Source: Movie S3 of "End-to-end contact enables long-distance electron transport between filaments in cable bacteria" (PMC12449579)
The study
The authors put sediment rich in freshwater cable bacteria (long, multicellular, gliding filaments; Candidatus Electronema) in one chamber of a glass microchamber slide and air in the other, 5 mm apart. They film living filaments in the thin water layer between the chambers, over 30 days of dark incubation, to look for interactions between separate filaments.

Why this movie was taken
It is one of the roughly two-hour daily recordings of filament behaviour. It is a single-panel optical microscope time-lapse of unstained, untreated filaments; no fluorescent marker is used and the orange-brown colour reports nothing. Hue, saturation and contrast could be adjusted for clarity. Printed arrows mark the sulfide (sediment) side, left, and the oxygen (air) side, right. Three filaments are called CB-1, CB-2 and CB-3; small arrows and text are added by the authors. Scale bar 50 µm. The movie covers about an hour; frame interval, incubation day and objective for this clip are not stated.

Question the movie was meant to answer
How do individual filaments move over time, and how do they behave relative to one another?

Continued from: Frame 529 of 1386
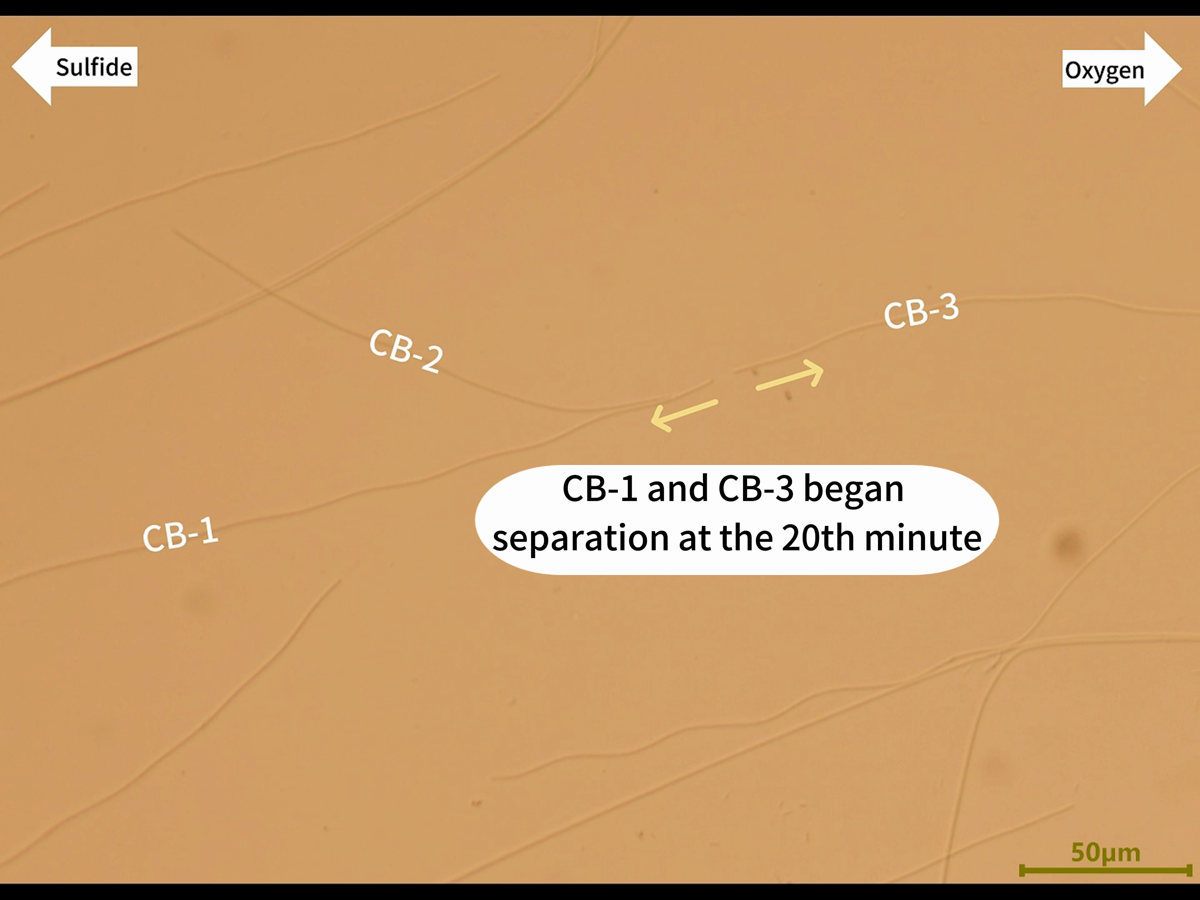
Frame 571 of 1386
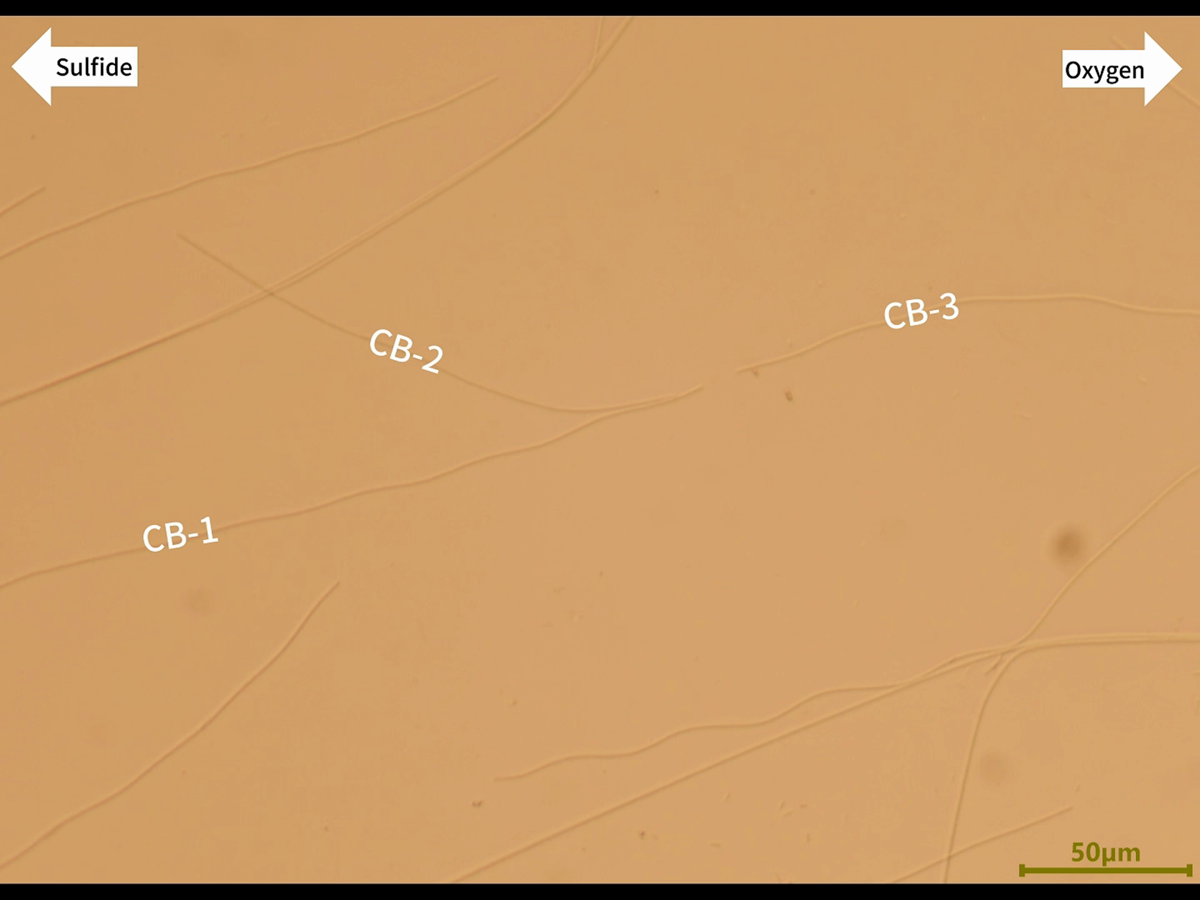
CB-1 and CB-3 are both gliding away from their former contact, so this looks like active withdrawal of each filament and not a passive loss of grip. CB-1 does more of it: its tip retreats about 3 µm toward sulfide while CB-3's end retreats about 1 µm toward oxygen, widening the clear water to roughly 10 µm. Two specks beside the gap stay still, so flow cannot easily explain opposite movements. With even frame spacing this takes under 2 min, putting CB-1 near 1.5 µm/min.

CB-2 continues toward oxygen, its sulfide-facing end moving about 2 µm, so CB-1 and CB-2 now slide past each other in opposite directions along their overlap. Their close contact therefore does not lock them together, and CB-2's leading tip, still about 7 µm behind, is nearing CB-1's. CB-2's approach could have prompted CB-1's retreat, but CB-3 withdraws without visible contact with CB-2, so spontaneous reversals or a shared chemical cue remain possible.

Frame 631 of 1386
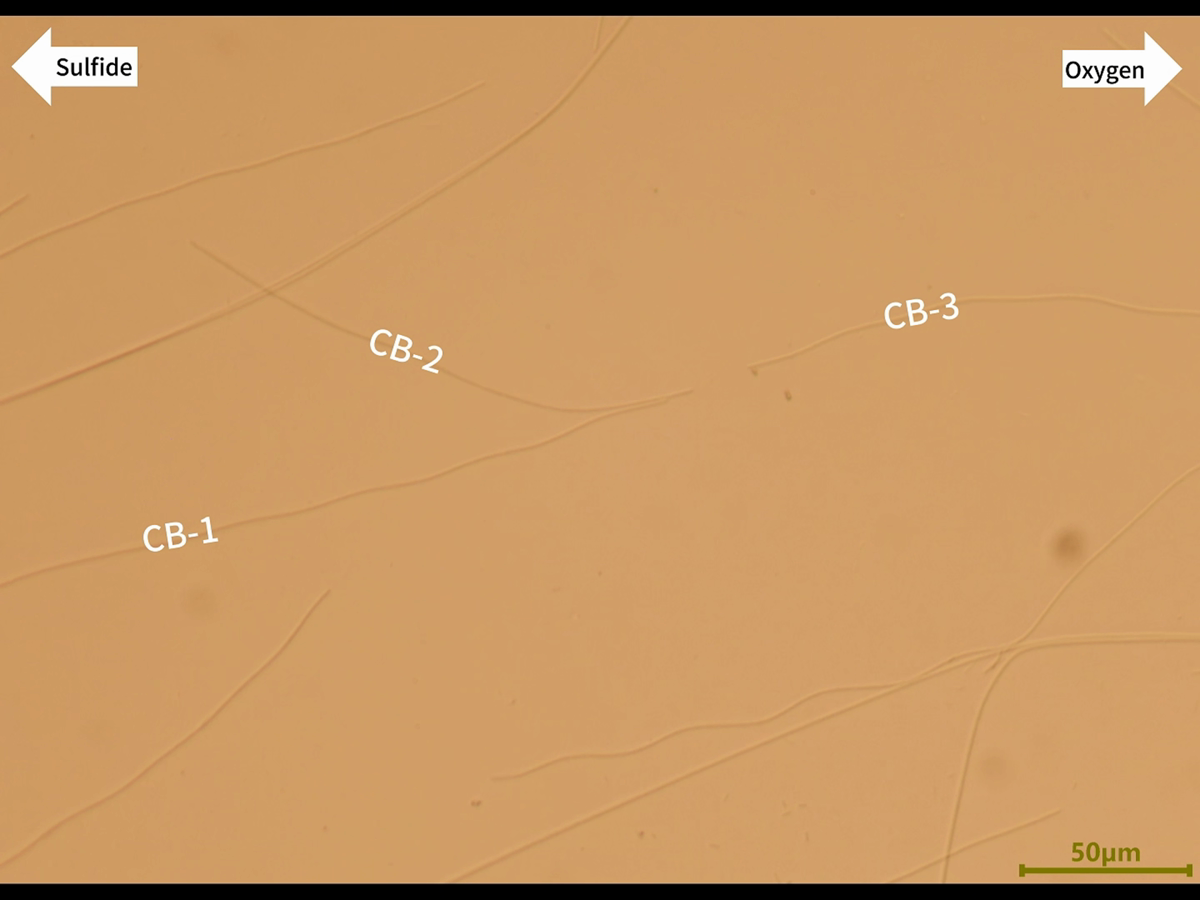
CB-2 overtakes CB-1 and becomes the foremost filament facing CB-3. CB-1's tip slides back about 10 µm toward sulfide along CB-2's side while CB-2's tip advances about 4 µm toward oxygen. The two draw level at about frame 612, and CB-2's tip now leads by roughly 7 µm. CB-1 and CB-2 therefore pass at close quarters without stopping each other. CB-3's end withdraws 3–4 µm toward oxygen, drawing level with a speck that stays put, so about 17 µm of clear water lies ahead of CB-2.

From about frame 601 every filament, bystanders included, moves about five times farther per frame. This is most simply a sparser sampling of time and not a sudden acceleration, because the earlier pictures were each held for about five frames and these are not. Speeds based on even frame spacing would be about five times too high here.

Four other free ends also retreat 3–6 µm toward sulfide. CB-1's withdrawal may therefore reflect a cue shared by neighbours and not CB-2's approach alone, although CB-2 and CB-3 moving toward oxygen rules out one uniform response.

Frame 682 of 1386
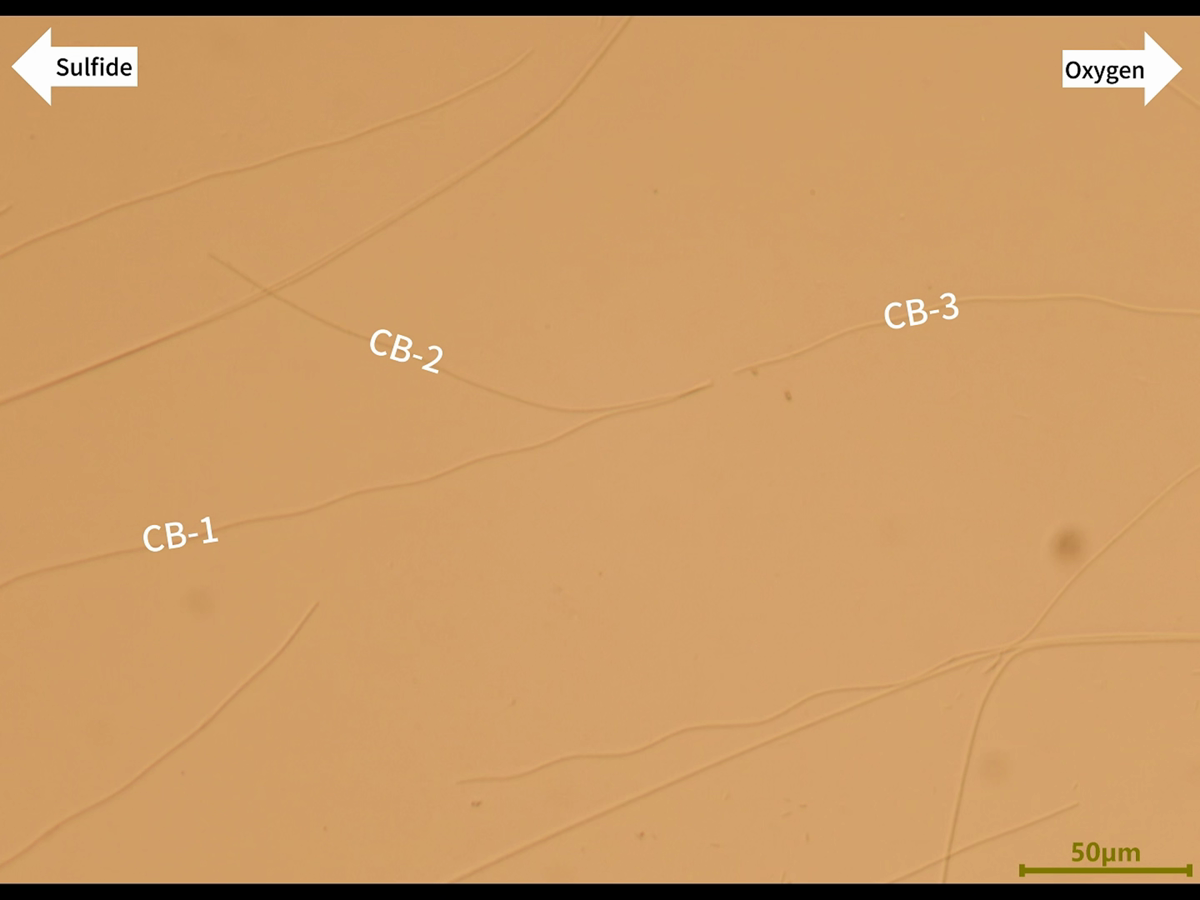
CB-1 has turned round and caught up with CB-2, so two tips now face CB-3 as it approaches. CB-1 first withdraws until its tip lies about 24 µm behind CB-2's, turns at around frame 646 with open water or CB-2's side beside it, and glides about 23 µm back along CB-2 to draw level with its tip. CB-2 advances about 6 µm toward oxygen, both ends together. CB-3 has also reversed, its end coming back about 5 µm toward sulfide, so the retreat described earlier was only temporary. Roughly 6 µm of open water remains.

CB-2 has therefore not simply taken CB-1's place. Both may be drawn toward CB-3, or both may be following the same slime; back-and-forth gliding on one trail would look the same. CB-1's quick return along CB-2's flank shows that close side contact allows gliding in either direction. Frames still sample time sparsely, so absolute speeds are uncertain, but CB-1 moves three to four times as fast as CB-2.

Other filaments again move both ways: one free end advances about 17 µm toward oxygen while another extends about 13 µm toward sulfide. That argues against flow or a single shared cue.

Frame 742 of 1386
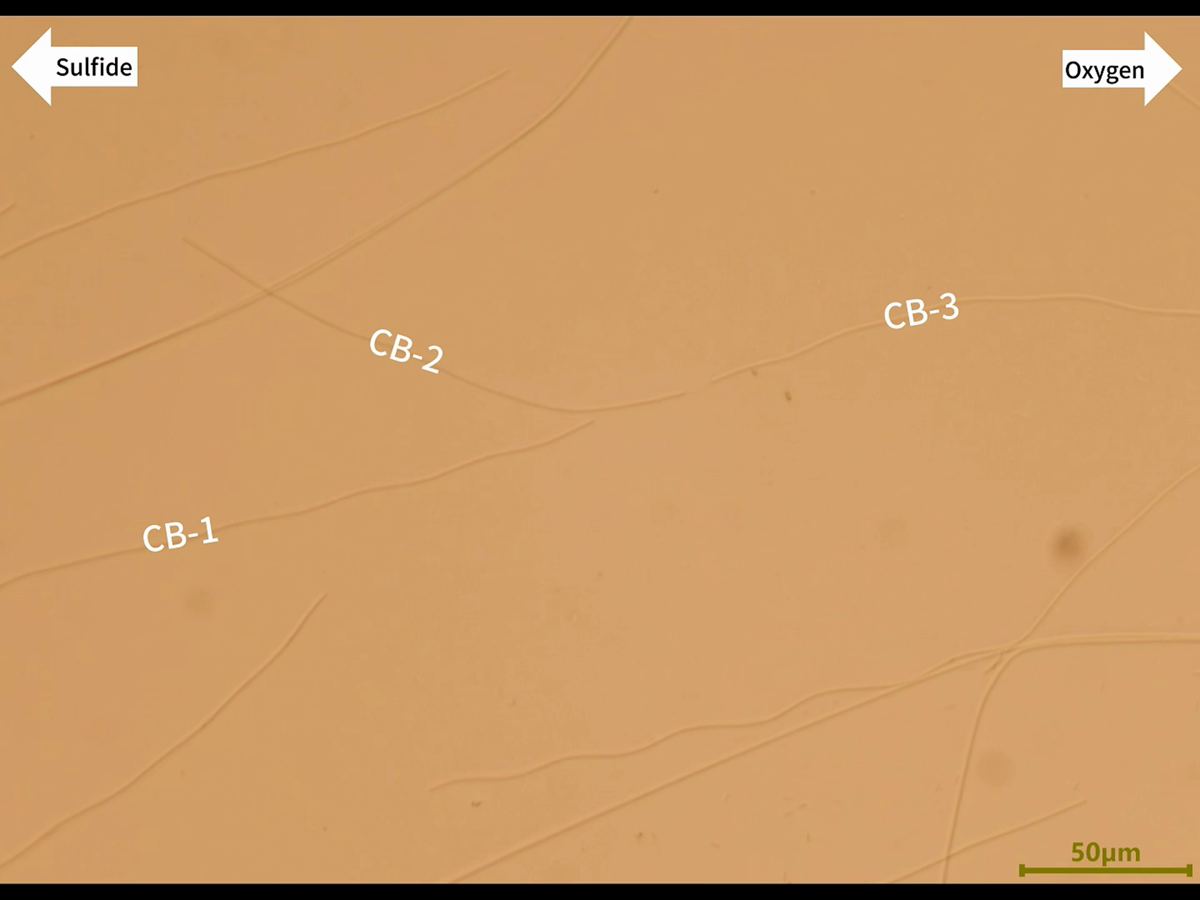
CB-1 and CB-2 both turn back from CB-3 at almost the same moment, and CB-3 follows. The gap narrows to a little under 5 µm at about frame 688, with clear water still between the tips, then CB-2's two ends retreat about 9 µm toward sulfide. The turn therefore needs no visible tip contact; a chemical cue, unseen slime or spontaneous reversal could explain it. CB-3's end advances about 7 µm into the vacated path, leaving roughly 7 µm of clear water.

CB-1 withdraws much farther, about 45 µm, running out of its overlap with CB-2 by mid-interval. It turns again at around frame 733 with no filament at its tip, and now lies about 28 µm behind CB-2's tip on its way back. Their side-by-side association was therefore reversible too, with any slime between them too weak to hold CB-1. The near-simultaneous turn of two filaments in contact, both facing CB-3, may mean that they answered one local cue, but a single coincidence cannot show it.

CB-3's advance may track CB-2 or simply reuse a trail. Two other free ends move 8–9 µm toward sulfide while two creep toward oxygen, so the wider group remains uncoordinated.

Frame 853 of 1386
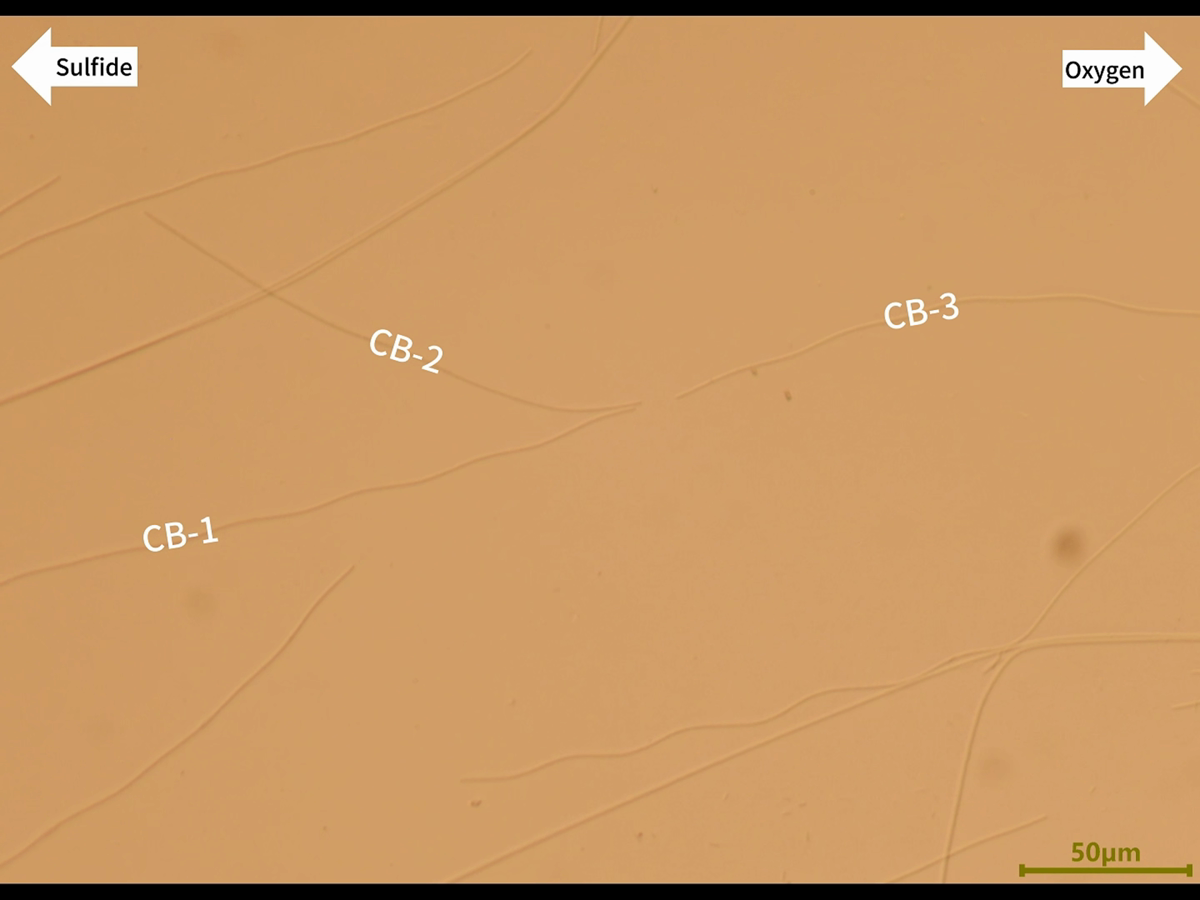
CB-1 is shuttling back and forth while CB-2 and CB-3 glide steadily toward sulfide. CB-1 first glides about 14 µm back to CB-2's side, reaching it at around frame 766, then retreats about 50 µm. It turns sharply at around frame 811, about 35 µm behind where it began this interval, and comes back nearly as far. Its tip now converges with CB-2's, nearly level and facing CB-3 across about 10 µm of water. Even frame spacing would put its fast phases near 25 µm/min, but since every filament is shown about five times faster in this stretch, about 5 µm/min is more likely.

CB-2's two ends both withdraw about 13 µm, and CB-3 follows by about 10 µm without catching up. CB-1 retraces much the same path, which suggests a slime trail or simple track-following. Its reversal beside CB-2 could be a response to contact, but its return without a visible partner at the turning point suggests some reversals are spontaneous or driven by chemistry. Several other free ends advance 8–15 µm toward oxygen while one retreats about 12 µm, so there is still no uniform response.

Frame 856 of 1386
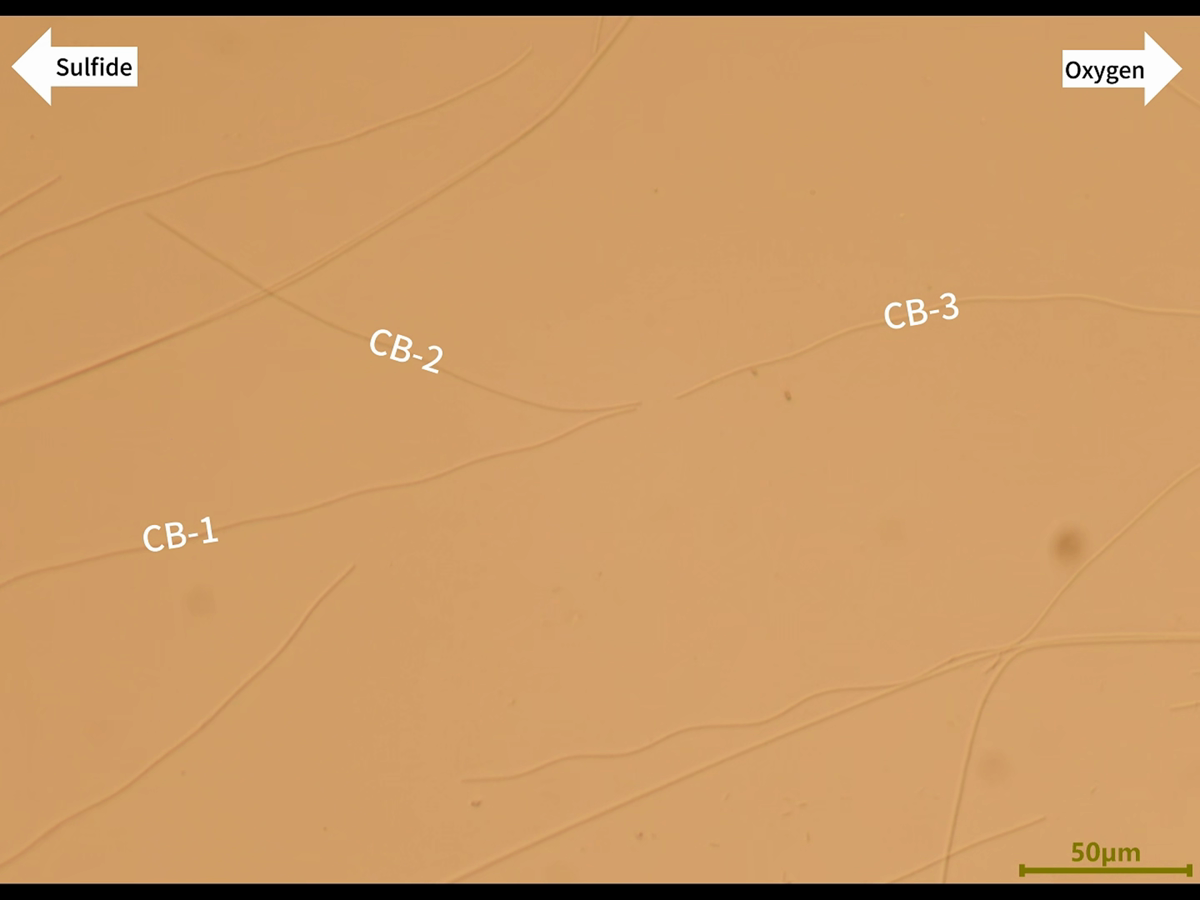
The filaments hold their positions over these three frames, perhaps 40 s given the sparse sampling of time in this stretch, so the arrangement is unchanged: CB-1's and CB-2's tips lie almost level, facing CB-3's end across about 10–11 µm of clear water.

The stillness does say something about CB-1. At the pace of its recent shuttling, it would have glided 2–3 µm over three frames, enough to see, yet its tip stays within measurement error beside CB-2's. CB-1 has therefore left its fast phase and is paused or at a turning point. Coming to rest against CB-2 could reflect contact, drag from slime or the start of another reversal; CB-1 also turned earlier with no partner visible at its tip, so contact is not required.

CB-2 and CB-3 cannot be called stopped, because their recent pace would shift them by less than 0.5 µm here. Neither CB-1 nor CB-2 has visibly met CB-3.

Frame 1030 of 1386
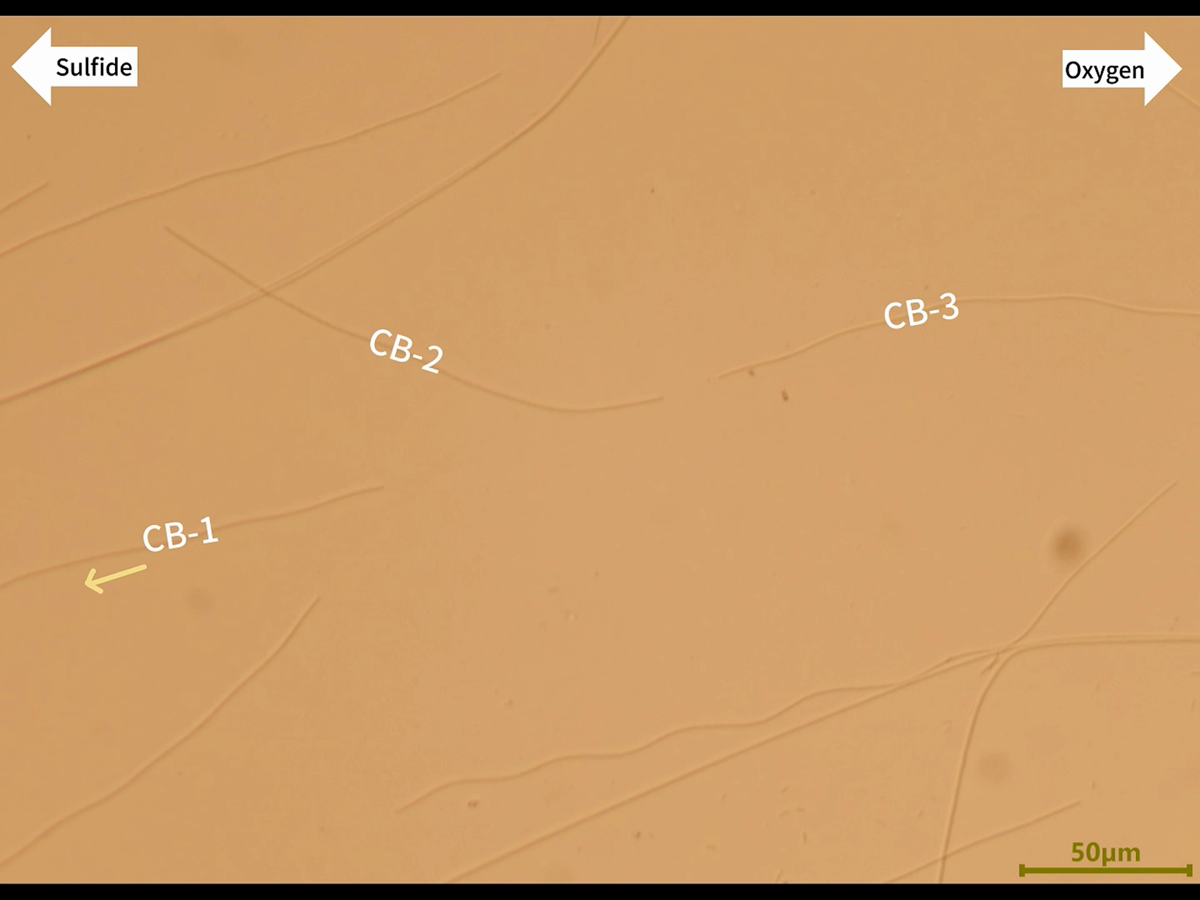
CB-1 has broken away from CB-2 and is shuttling over ever longer distances, so their side-by-side meeting did not bind them. CB-1 withdraws about 60 µm toward sulfide, comes back about 35 µm, withdraws about 90 µm, and returns nearly 50 µm before turning again. It keeps retracing its track, and several turns happen with no visible partner at its free tip, which favours internal or chemical triggers, though its far end is out of view. Its fastest phases would be about 40 µm/min with even frame spacing, but nearer 8 µm/min if time is sampled five times more sparsely here.

CB-2 drifts about 8 µm toward sulfide until its sulfide-facing tip again lies on the neighbour it touched at the start, then reverses and advances about 15 µm, both ends together. Nothing touches its oxygen-facing tip at the turn, so contact there is not required, but contact at the other end remains a possible trigger. CB-3 first creeps 1–2 µm farther toward sulfide, turns at around frame 880, then withdraws about 15 µm toward oxygen. CB-2 now trails it across about 17 µm of water, perhaps only sharing a trail.

At about frame 1020 several bystander ends jump 2–6 µm between successive pictures and movement per frame drops back for all, so some time is probably missing there.

